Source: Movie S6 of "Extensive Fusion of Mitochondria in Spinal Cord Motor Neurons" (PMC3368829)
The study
The authors label mitochondria in cultured rat embryonic spinal cord motor neurons with mitoKaede, a matrix-targeted fluorescent protein that changes from green to red after brief blue light. They convert mitochondria in a small area of a cell body or neurite and follow the two colours by live wide-field fluorescence imaging.

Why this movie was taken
It is the last of three recordings of the same length of one living neurite (56 days in vitro, no drug mentioned), made 21 hours after a subset of its mitochondria was photoconverted. Left panel, red channel (converted mitoKaede); middle, green channel (unconverted mitoKaede); right, merge, where overlap of the two looks yellow. The neurite could be a dendrite or an axon; the authors could not tell. The printed clock runs from 00:00:00 to 00:59:40 over 180 frames; the text instead gives one image every 10 s for 30 min, so the true interval is uncertain. Scale bar 10 µm.

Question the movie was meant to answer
At this late time, where are the red and green proteins along the neurite, and do any mitochondria move, and with which colours?

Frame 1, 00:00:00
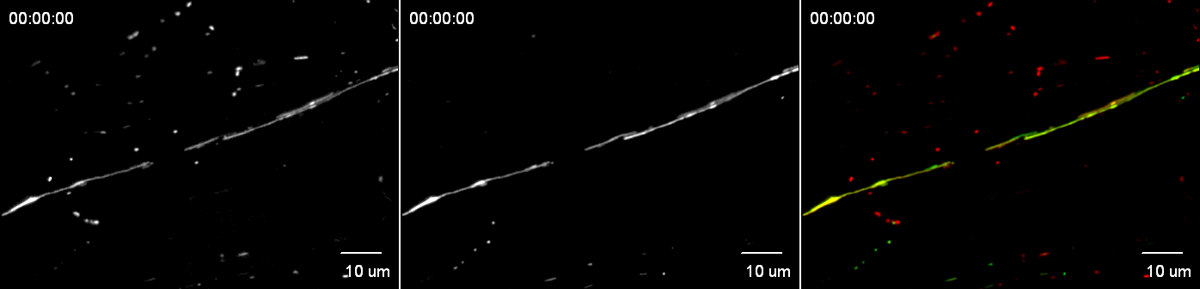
The neurite is packed with mitochondria, long thin organelles lying end to end or side by side. In neurons generally, kinesin and dynein carry some mitochondria along microtubules while many stay docked, and fusion and fission exchange their contents. MitoKaede sits in the matrix, so converted protein should reach an unconverted mitochondrion only if the two fuse. The recording asks where both forms lie 21 hours after conversion, and which mitochondria still travel.

Both forms already occupy most of the neurite's mitochondria, since the converted and unconverted signals overlap along nearly its whole length. This fits repeated fusion of the two populations. In the recording made just after conversion, most converted mitochondria of this neurite showed almost no unconverted signal, so incomplete conversion is a weak alternative, whereas newly imported, unconverted mitoKaede could still contribute. Mixing is not uniform: beside the mitochondrion-free gap, a thin strand rich in unconverted protein runs against neighbours with more of the converted form, so adjacent mitochondria probably keep separate matrices, although wide-field imaging blurs closely packed ones together.

Off the neurite, scattered spots appear mostly in the converted channel alone. They may be mitochondria in other processes, or autofluorescent material such as lipofuscin in this old culture. A few spots show only unconverted protein, probably mitochondria of other neurites. One frame cannot show movement; the gap should make any mitochondrion crossing it easy to see.

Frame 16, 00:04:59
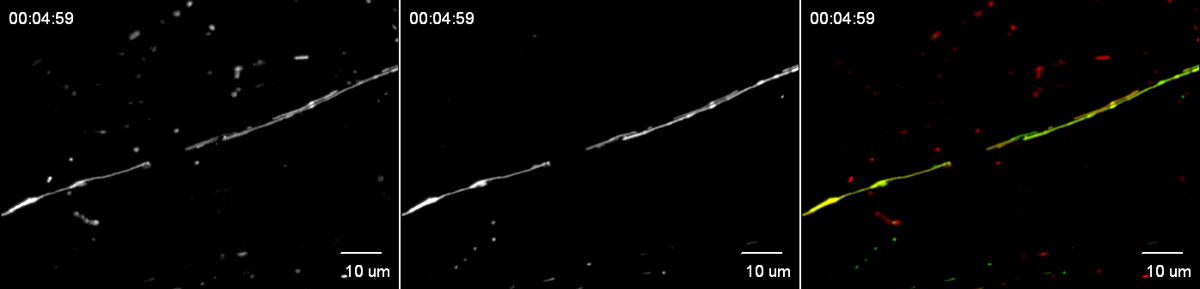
The neurite holds most of its mitochondria in place while a few travel past them. A mitochondrion carrying unconverted mitoKaede with no detectable converted protein separates from the patch near the gap's lower edge by 00:59, leaving a smaller patch behind, through either fission or one organelle sliding off another. It moves away from the gap at about 0.1 µm/s by the printed clock, probably on motors, overlaps the swelling from about 02:19, and is out on the far side by 03:00 to 03:19. It then pauses about 5 µm beyond. The swelling keeps the unconverted-rich flank it had at the start, and the traveller gains no visible converted signal, so this meeting favours passing over fusion.

A second, dim mitochondrion carrying both forms crosses the gap in the same direction. It comes off the upper strands, is faintly visible in the gap from 01:59 to 02:40, and reaches the lower swelling by about 04:20. The gap therefore lacks parked mitochondria, not a working transport path.

Toward the upper end, a bright, mainly unconverted mitochondrion stays put until about 04:39, then starts toward the gap, moving about 2 µm by 04:59. Off the neurite, the converted-only spots stay nearly fixed; their late dimming looks like defocus.

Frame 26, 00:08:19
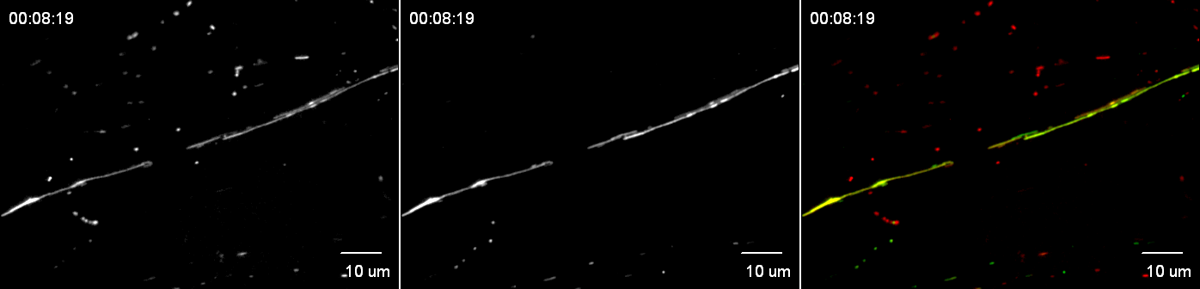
A mitochondrion rich in unconverted mitoKaede continues its journey toward the gap, so the shift noted near the upper end was the start of real transport. It travels about 10 µm between 04:59 and 07:40, creeping near 05:59 and moving fastest from 06:40 to 07:19. By 08:19 it has halted beside a stationary mitochondrion containing both forms. It averages roughly 0.06 µm/s by the printed clock, or about twice that at 10 s per image. Such uneven, one-way progress probably reflects motors working intermittently against tethers or crowding.

A weaker patch of converted protein moves along the same path at the same time, about half as strong as the unconverted signal. This traveller is therefore a mixed mitochondrion, unlike the one seen earlier, and has probably fused with a converted mitochondrion at some time since the labelling. The halted organelle remains a distinct patch, so arrival shows contact or close approach, not fusion.

The gap stays empty, and the lower swelling keeps its unconverted-rich flank. A faint, mostly unconverted body enters from the lower end by about 07:20 and heads toward the gap. Off-neurite spots sharpen again without moving, supporting defocus as the cause of their earlier dimming.

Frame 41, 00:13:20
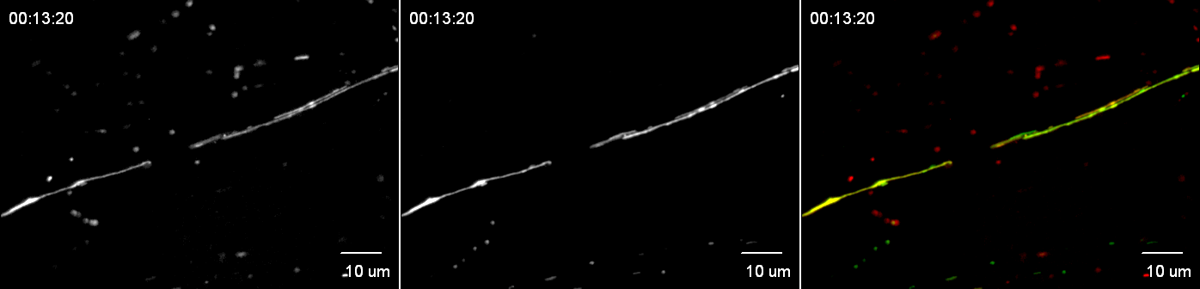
The mixed, mainly unconverted mitochondrion sets off again toward the gap, so the halt noted at 08:19 was only a pause. It overlaps the dense stationary site containing both forms near 09:13 to 09:40, then emerges on the gap side by 10:39, about 5 µm from its starting point. It lingers until about 12:33, then advances roughly another 1 µm by 13:20. The stationary organelle keeps its place, which suggests that one is attached to motors while the other stays docked.

Its weaker converted signal still moves with it, so the two forms belong to one travelling organelle and not to chance overlap with parked neighbours. Their separation argues against stable fusion with the stationary site. A brief fusion with partial matrix exchange remains possible, because wide-field overlap would hide it.

Two other mitochondria are moving. The faint unconverted one from the lower end overlaps and passes the lower swelling by 10:40, then slows several micrometres short of the gap by 12:00. Toward the upper end, a second unconverted-rich mitochondrion appears by 13:00 and covers about 7 µm toward the gap by 13:20, too far for a focus change to mimic. Traffic thus runs in both directions, while the gap itself stays empty.

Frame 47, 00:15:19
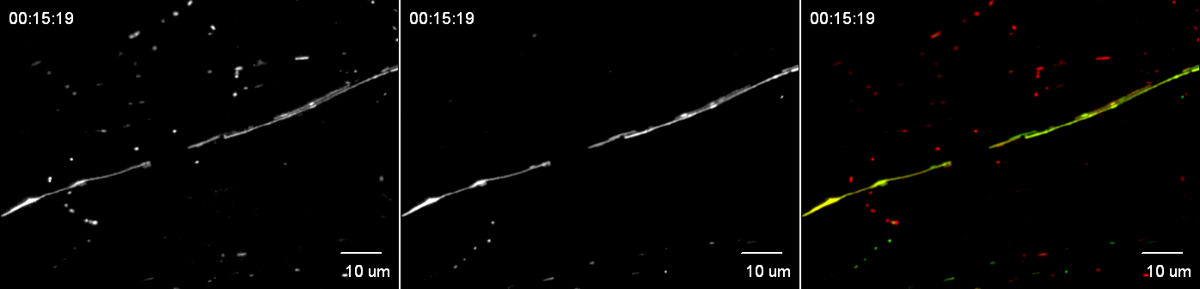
The second, unconverted-rich mitochondrion runs up behind the mixed traveller, which then moves off again by itself. The newcomer covers about 9 µm by 13:59, averaging roughly 0.2 µm/s by the printed clock (twice that at 10 s per image), and reaches the dense parked site, which brightens until about 14:19. By 14:40 the site is near its earlier level and the newcomer lies about 3 µm behind it, so it has backed away after brief contact. A short reversal like this probably reflects a switch between opposing motors.

The patch that shifts ahead, moving about 4 µm farther toward the gap by 15:19, is the mixed traveller that had been waiting there: weaker converted signal moves with it, whereas the newcomer carries little or none and stays behind. The two have kept different compositions, so their approach gave no sign of matrix mixing. The parked site's return to its earlier level also argues against lasting fusion.

Below the gap, the faint unconverted mitochondrion creeps another 5 µm or so to the lower edge cluster. The long mitochondria nearer the gap barely move, and no mitochondrion is in the gap.

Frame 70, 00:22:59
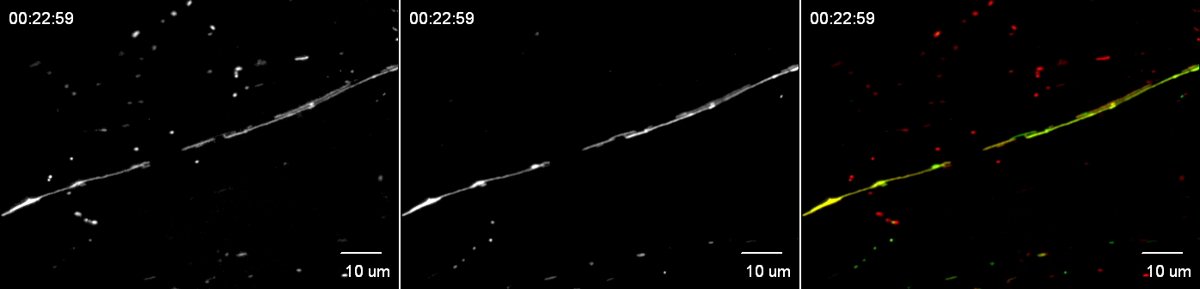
The mixed, mainly unconverted mitochondrion crosses the gap, showing that this empty stretch can carry transport. It advances about 6 µm by 16:39, then roughly 13 µm in each of the next two 80 s steps, passing the parked mitochondria and appearing alone in the gap at 19:00 to 19:19. There no neighbour masks its colours: it carries converted protein at about 40% of its unconverted signal, whereas the parked organelle at the gap's upper edge has slightly more converted than unconverted. Having passed along that organelle, it keeps a clearly different mixture, so contact did not equalise them.

Beyond the gap, it settles inside the lower edge cluster by 20:20, moves about 2 µm farther by 21:40, then comes back by 22:59. It can be followed continuously in both forms, so this is a reversal, probably from a changed balance of kinesin and dynein activity.

A small mitochondrion with almost no converted protein crosses the other way first, leaving the lower cluster at 15:40 and reaching the parked organelle by 17:00. Far behind, the unconverted-rich mitochondrion that had backed away rests until 21:40, then runs toward the gap again. The parked organelle's tip creeps about 1.5 µm into the gap, so it is not rigidly anchored.

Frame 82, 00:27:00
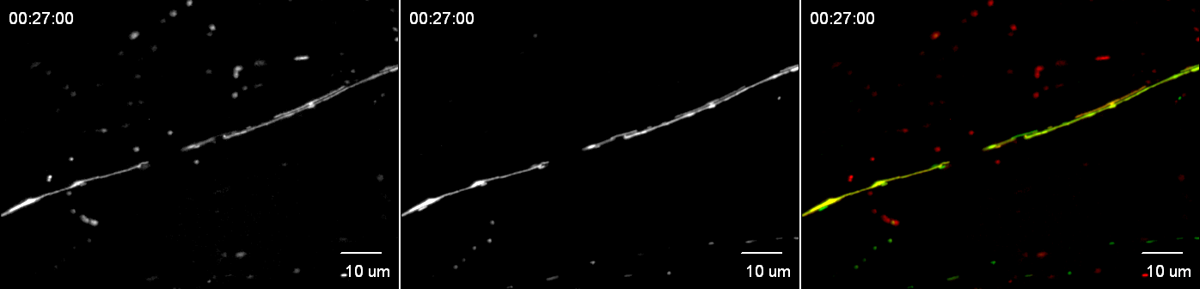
Two mitochondria of different composition cross the gap in opposite directions and pass each other. The mixed, mainly unconverted one stays inside the lower cluster until 24:20, clears its edge by 24:59, and covers about 5 µm to 25:40 (0.14 µm/s by the printed clock). It reaches the parked organelle at the upper edge by 26:20. It is the earlier arrival, followed continuously, so its direction has switched, probably through a changed balance of kinesin and dynein activity. In the gap it still carries converted protein at about 40% of its unconverted signal.

The other shows no detectable converted protein. It pauses in the upper strands from 24:00 to 24:40, then runs past the parked organelle, meeting the first near its tip at 26:20. It is alone in the gap at 26:40 and in the lower cluster by 27:00, moving up to nearly 0.4 µm/s. Neither visibly changes composition.

At 27:00 the mixed one lies about 2 µm along the parked organelle as a distinct patch, so contact has not yet produced obvious matrix mixing.

In another process below, a spot that showed both forms separates: an unconverted rod slides off and moves away after 23:40, while the converted spot stays. The overlap there was two superimposed objects, a caution for reading overlap as fusion.

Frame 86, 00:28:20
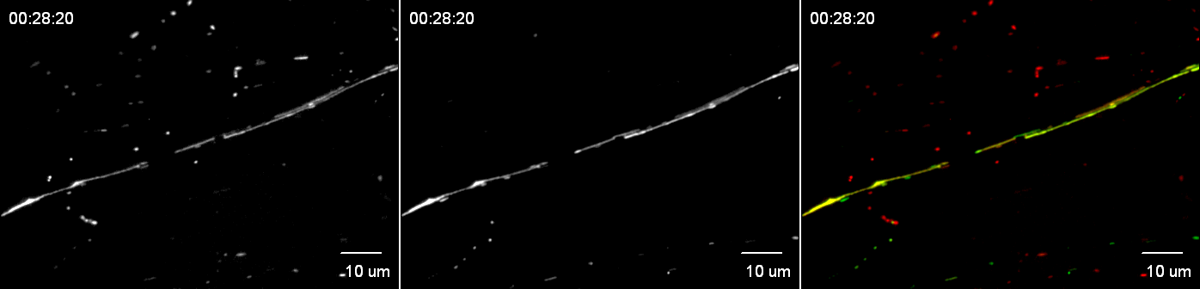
The mixed mitochondrion that crossed the gap turns back and slips off the parked organelle it met. It sits still until 27:40, then moves about 1.7 µm toward the gap by 28:00 and about 2 µm more by 28:20, when most of it lies in the gap. The organelle's thin tip still touches its trailing end, so the two may be linked, but any pull on the tip is no more than a few tenths of a micrometre. Its converted signal, about 40% of the unconverted, is unchanged, and the organelle stays richer in converted protein. Some two minutes of contact have therefore produced no detectable matrix exchange. Meeting a neighbour is evidently not enough for fusion.

Across the gap, the unconverted-only mitochondrion that had just crossed leaves the lower edge cluster after 27:19. It continues away from the gap, covering about 4 µm by 27:40 and 3 µm more by 28:00 (near 0.2 µm/s by the printed clock), then slows to a crawl. The cluster dims behind it, while its converted signal stays put. From the lower end, another unconverted-only mitochondrion advances several micrometres toward the gap by 28:20, so the two are now approaching each other along the same stretch.

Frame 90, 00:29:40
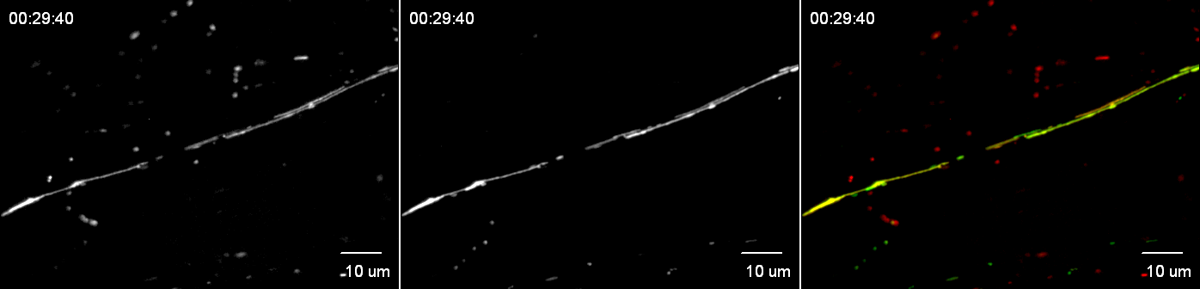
The mixed mitochondrion breaks contact with the parked organelle and re-enters the gap alone. By 28:40 clear space separates them, and the organelle's tip rests about 0.7 µm or less behind where it had touched the traveller. That small recoil may mean a weak link gave way, but it could equally be the organelle's own drift. The traveller keeps the same mixture as before the visit, with converted signal at about 40 to 45% of the unconverted, so the encounter left no detectable exchange. It advances unevenly, about 4.5 µm in all (near 0.06 µm/s by the printed clock), ending within 3 µm of the lower cluster.

Near the lower swelling, two mitochondria without detectable converted protein pass each other. The one moving toward the gap gains about 7 µm and merges visually with the swelling by 29:40. The one moving away resumes after 28:40, reaches the swelling by 29:00 and lies beyond it at 29:40. Such two-way traffic means that crowding does not block transport, and again contact need not lead to lasting fusion.

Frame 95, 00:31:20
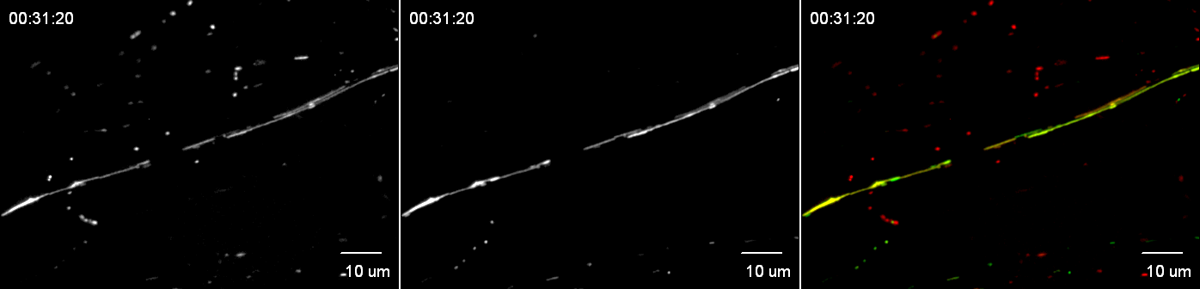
The mixed, mainly unconverted mitochondrion completes its round trip across the gap. It covers about 2.5 µm by 30:20 (near 0.06 µm/s by the printed clock), then creeps only about 1 µm more to rest at the lower cluster's tip by 31:20. It stays a distinct patch and brings its converted signal with it, so it has probably docked or stalled against the cluster without merging.

Near the lower swelling, the outbound unconverted-only mitochondrion moves about 2.5 µm farther from the gap by 30:00 and then becomes hard to follow among the dense mitochondria below. Its inbound counterpart pauses at the swelling's flank, steps back about 2 µm by 30:20, then turns again and runs through. The swelling brightens as they overlap at 30:39 to 31:00, and by 31:20 the mitochondrion is out on the gap side with no converted counterpart. Such a brief retreat before a run probably reflects opposing motors switching on and off. The swelling returns near its earlier form and the traveller gains no converted protein, favouring passage over lasting fusion.

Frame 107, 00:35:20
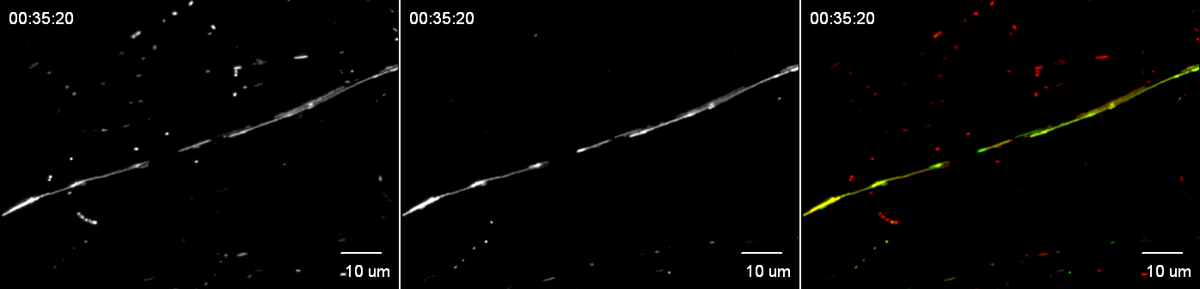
The unconverted-only mitochondrion that emerged from the lower swelling crosses the gap toward the upper segment, passing the mixed one on its way. It covers about 5 µm by 31:59, slows to about 1 µm or less by 32:40, then overlaps the patch resting in the edge cluster at 33:20. By 34:00 it lies alone in the gap with no detectable converted signal, while the mixed mitochondrion, identified by its converted signal, stays in the cluster. Their different compositions settle who moved, and show that the meeting caused neither stable fusion nor visible exchange.

The traveller barely moves until 34:40, then covers about 6 µm by 35:20 (0.15 µm/s by the printed clock), probably as motors re-engage, and reaches the parked organelle's tip. It remains distinct there, so contact is shown, not mixing.

At the upper end, a dimmer mitochondrion carrying clear amounts of both forms sets off toward the gap after about 31:20. It covers more than 20 µm through the upper strands by 35:20, near 0.1 µm/s. Transport is therefore not confined to unconverted-rich mitochondria. The parked organelle's far end also draws back about 1.5 µm, opening a second, short empty stretch behind it.

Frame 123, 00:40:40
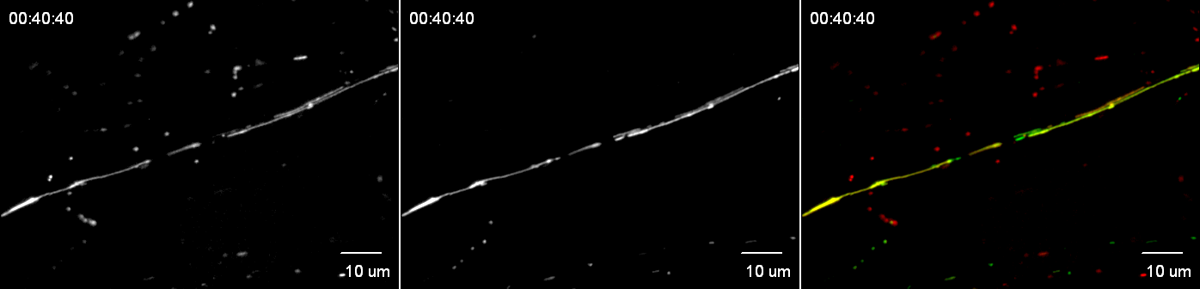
The unconverted-only mitochondrion that reached the parked organelle travels along its whole length and leaves it behind. It reaches the far end by 36:00 to 36:20, pauses until at least 37:00, and joins the upper cluster by 37:40. The parked organelle keeps its mixture, with slightly more converted than unconverted protein, so this contact caused no visible exchange. It then creeps nearly 3 µm into the gap.

Two more mitochondria move between the segments. A thin, faint one with only unconverted protein crosses the gap from 39:00, runs along the parked organelle and reaches the upper cluster by 40:20, near 0.25 µm/s by the printed clock. The dimmer mitochondrion with both forms comes the other way through the upper strands, crosses the short space behind the parked organelle near 40:00 to 40:20, and overlaps its far end by 40:40, which brightens.

In the lower cluster, the resting mixed mitochondrion slips back about 3 µm by 38:00, then returns. An unconverted-only one arrives from the swelling, overlaps it at 39:40, and lies ahead of it in the gap at 40:40, having passed. At 40:40 the first unconverted-only traveller reappears on the upper cluster's gap side, a short reversal.

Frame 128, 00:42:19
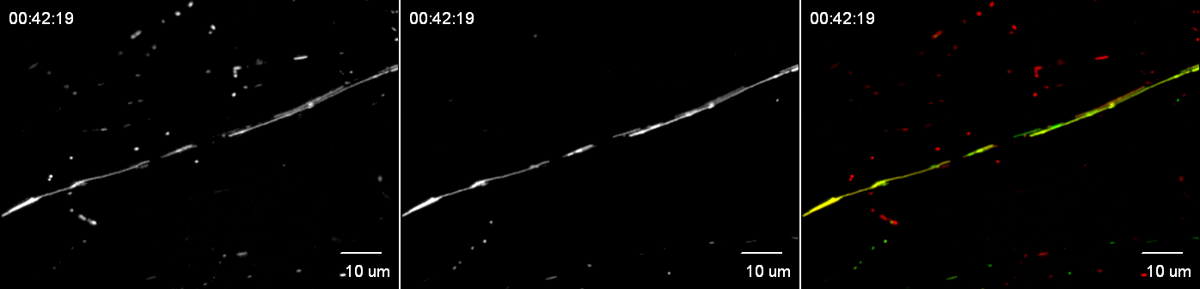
Three mitochondria now gather on the parked organelle. A small one with only unconverted protein and, just behind it, the mixed mainly unconverted one leave the lower cluster together after 40:40. Both are on the organelle by 41:20 and reach about 3 µm along it by 41:40 (roughly 0.15 to 0.2 µm/s by the printed clock). In the gap their compositions differ clearly: the leader shows no detectable converted signal, while the follower carries it at about 45% of the unconverted. The dimmer mitochondrion with both forms comes from the opposite end and overlaps the same organelle. The visitors stay as concentrated patches to 42:19, without an even spread along the organelle, so overlap has not yet led to obvious matrix mixing.

The parked organelle creeps about 1 µm toward the lower cluster, opposite to two of its visitors, so it is probably moved by its own motors or loosely tethered.

At the upper cluster, the unconverted-only traveller holds until 40:59, merges visually with the cluster about 3 µm back by 41:20, and moves another 5 µm or more deeper by 42:19: its short excursion has reversed. A fainter unconverted body, probably the thin recent arrival, runs ahead of it. Converted signal along the cluster hardly changes.

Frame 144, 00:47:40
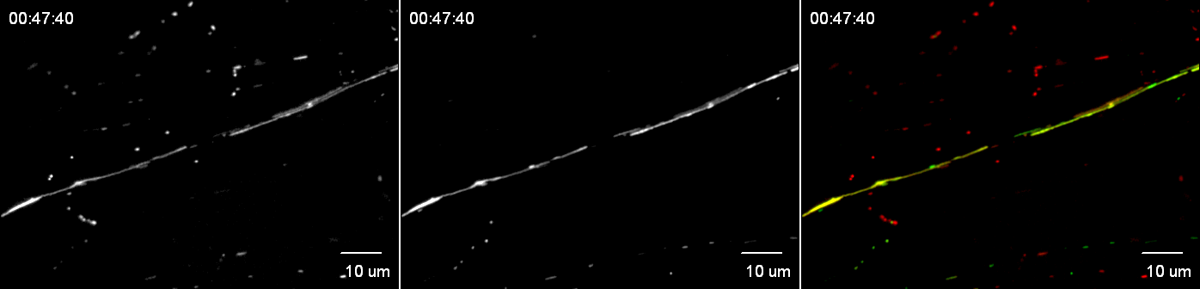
The shuttling mixed mitochondrion and the parked organelle exchange matrix, best explained by fusion. Until 46:00 the shuttler slides along the organelle keeping its mainly unconverted mixture, while clear stretches of organelle have a converted-to-unconverted ratio near 1.2. By 46:40 the organelle has fallen to about 1.0 along its length and the shuttler has risen from about 0.4 to 0.75. Parked strands elsewhere keep their ratios, so bleaching or focus cannot explain it. The shuttler nevertheless stays a distinct patch at 47:00, then by 47:40 spans the space to the lower cluster from the organelle's near end. In other cells, brief fusions exchange matrix in this way, and models of neurons propose that passing mitochondria renew parked ones so (PMC8216566).

Contact alone is not enough: the small unconverted-only visitor stays about five minutes, leaves by 46:40 still without detectable converted protein, and reaches the lower cluster. The dim mixed visitor also slides off, near 43:20, and enters that cluster.

In the upper cluster, the unconverted-only traveller moves away from the gap and overlaps a dense parked site at 43:53. It slows, gains about 10 µm in all by 46:00, then holds to 47:40. The site brightens only during overlap, which favours passing.

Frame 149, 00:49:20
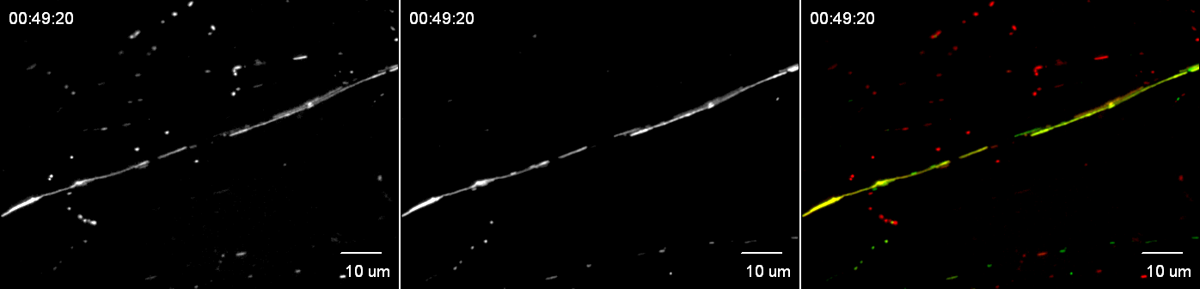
The mitochondrion that exchanged matrix with the parked organelle now separates from it, completing a brief fusion and fission as the colours read it. It lies at the organelle's near end until about 48:39, spans the space to the lower cluster at 49:00, and sits inside the cluster as a compact patch by 49:20. It leaves with a converted-to-unconverted ratio near 0.8, against about 0.4 before, while the organelle stays near 0.97. Both keep their new mixtures after parting, which superposition could not produce. The organelle barely moves: the roughly 2 µm that opens is where its partner had been.

The unconverted-only mitochondrion in the upper cluster starts moving away from the gap again, so its halt was a pause. It holds until 48:00, then covers about 10 µm by 49:20 (near 0.13 µm/s by the printed clock), sliding along a parked mitochondrion that afterward looks much as before. It reaches the bright organelles at the edge of view, still with no converted patch alongside.

Below the gap, the dim mixed mitochondrion creeps toward the lower swelling, and a small unconverted-only one darts about 5 µm past the swelling and back.

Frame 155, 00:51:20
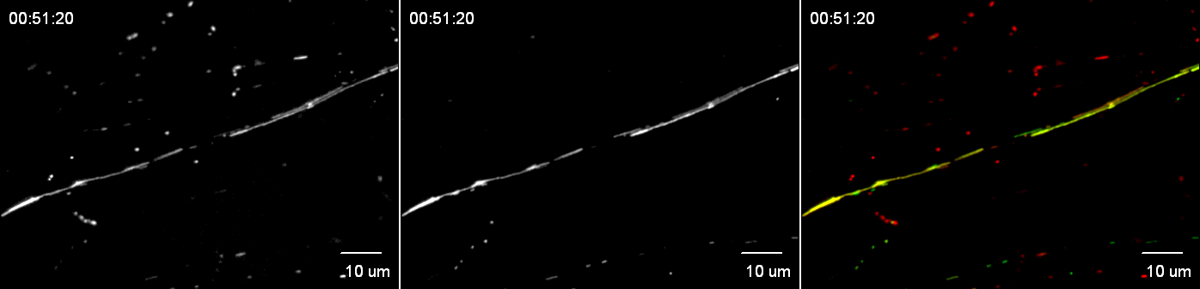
Mitochondria of both kinds run away from the gap and pass the lower swelling. The small unconverted-only one that had visited the parked organelle covers about 3 µm by 49:39 and another 4 µm or so by 50:00, when the swelling brightens. It is out beyond by 50:20, then slows, gaining only 3 µm or so by 51:20. The dim mixed mitochondrion overlaps the swelling at the same time and catches up with it on the far side by 51:00 to 51:20. They lie against each other there, distinguishable mainly by the converted signal of one. The swelling returns near its earlier form, favouring passage over lasting fusion, though brief exchange could be hidden.

In the lower cluster, the mitochondrion that parted from the parked organelle moves about 5 µm away from the gap by 50:40, then turns back. It now carries nearly as much converted as unconverted signal, so its new mixture persists.

At the upper edge of view, the signal fades by 50:00 and exposes separate parked mitochondria, so the earlier traveller has probably moved out of view. The parked organelle creeps about 1 µm back toward the lower cluster but remains separate, so it stays loosely held rather than anchored.

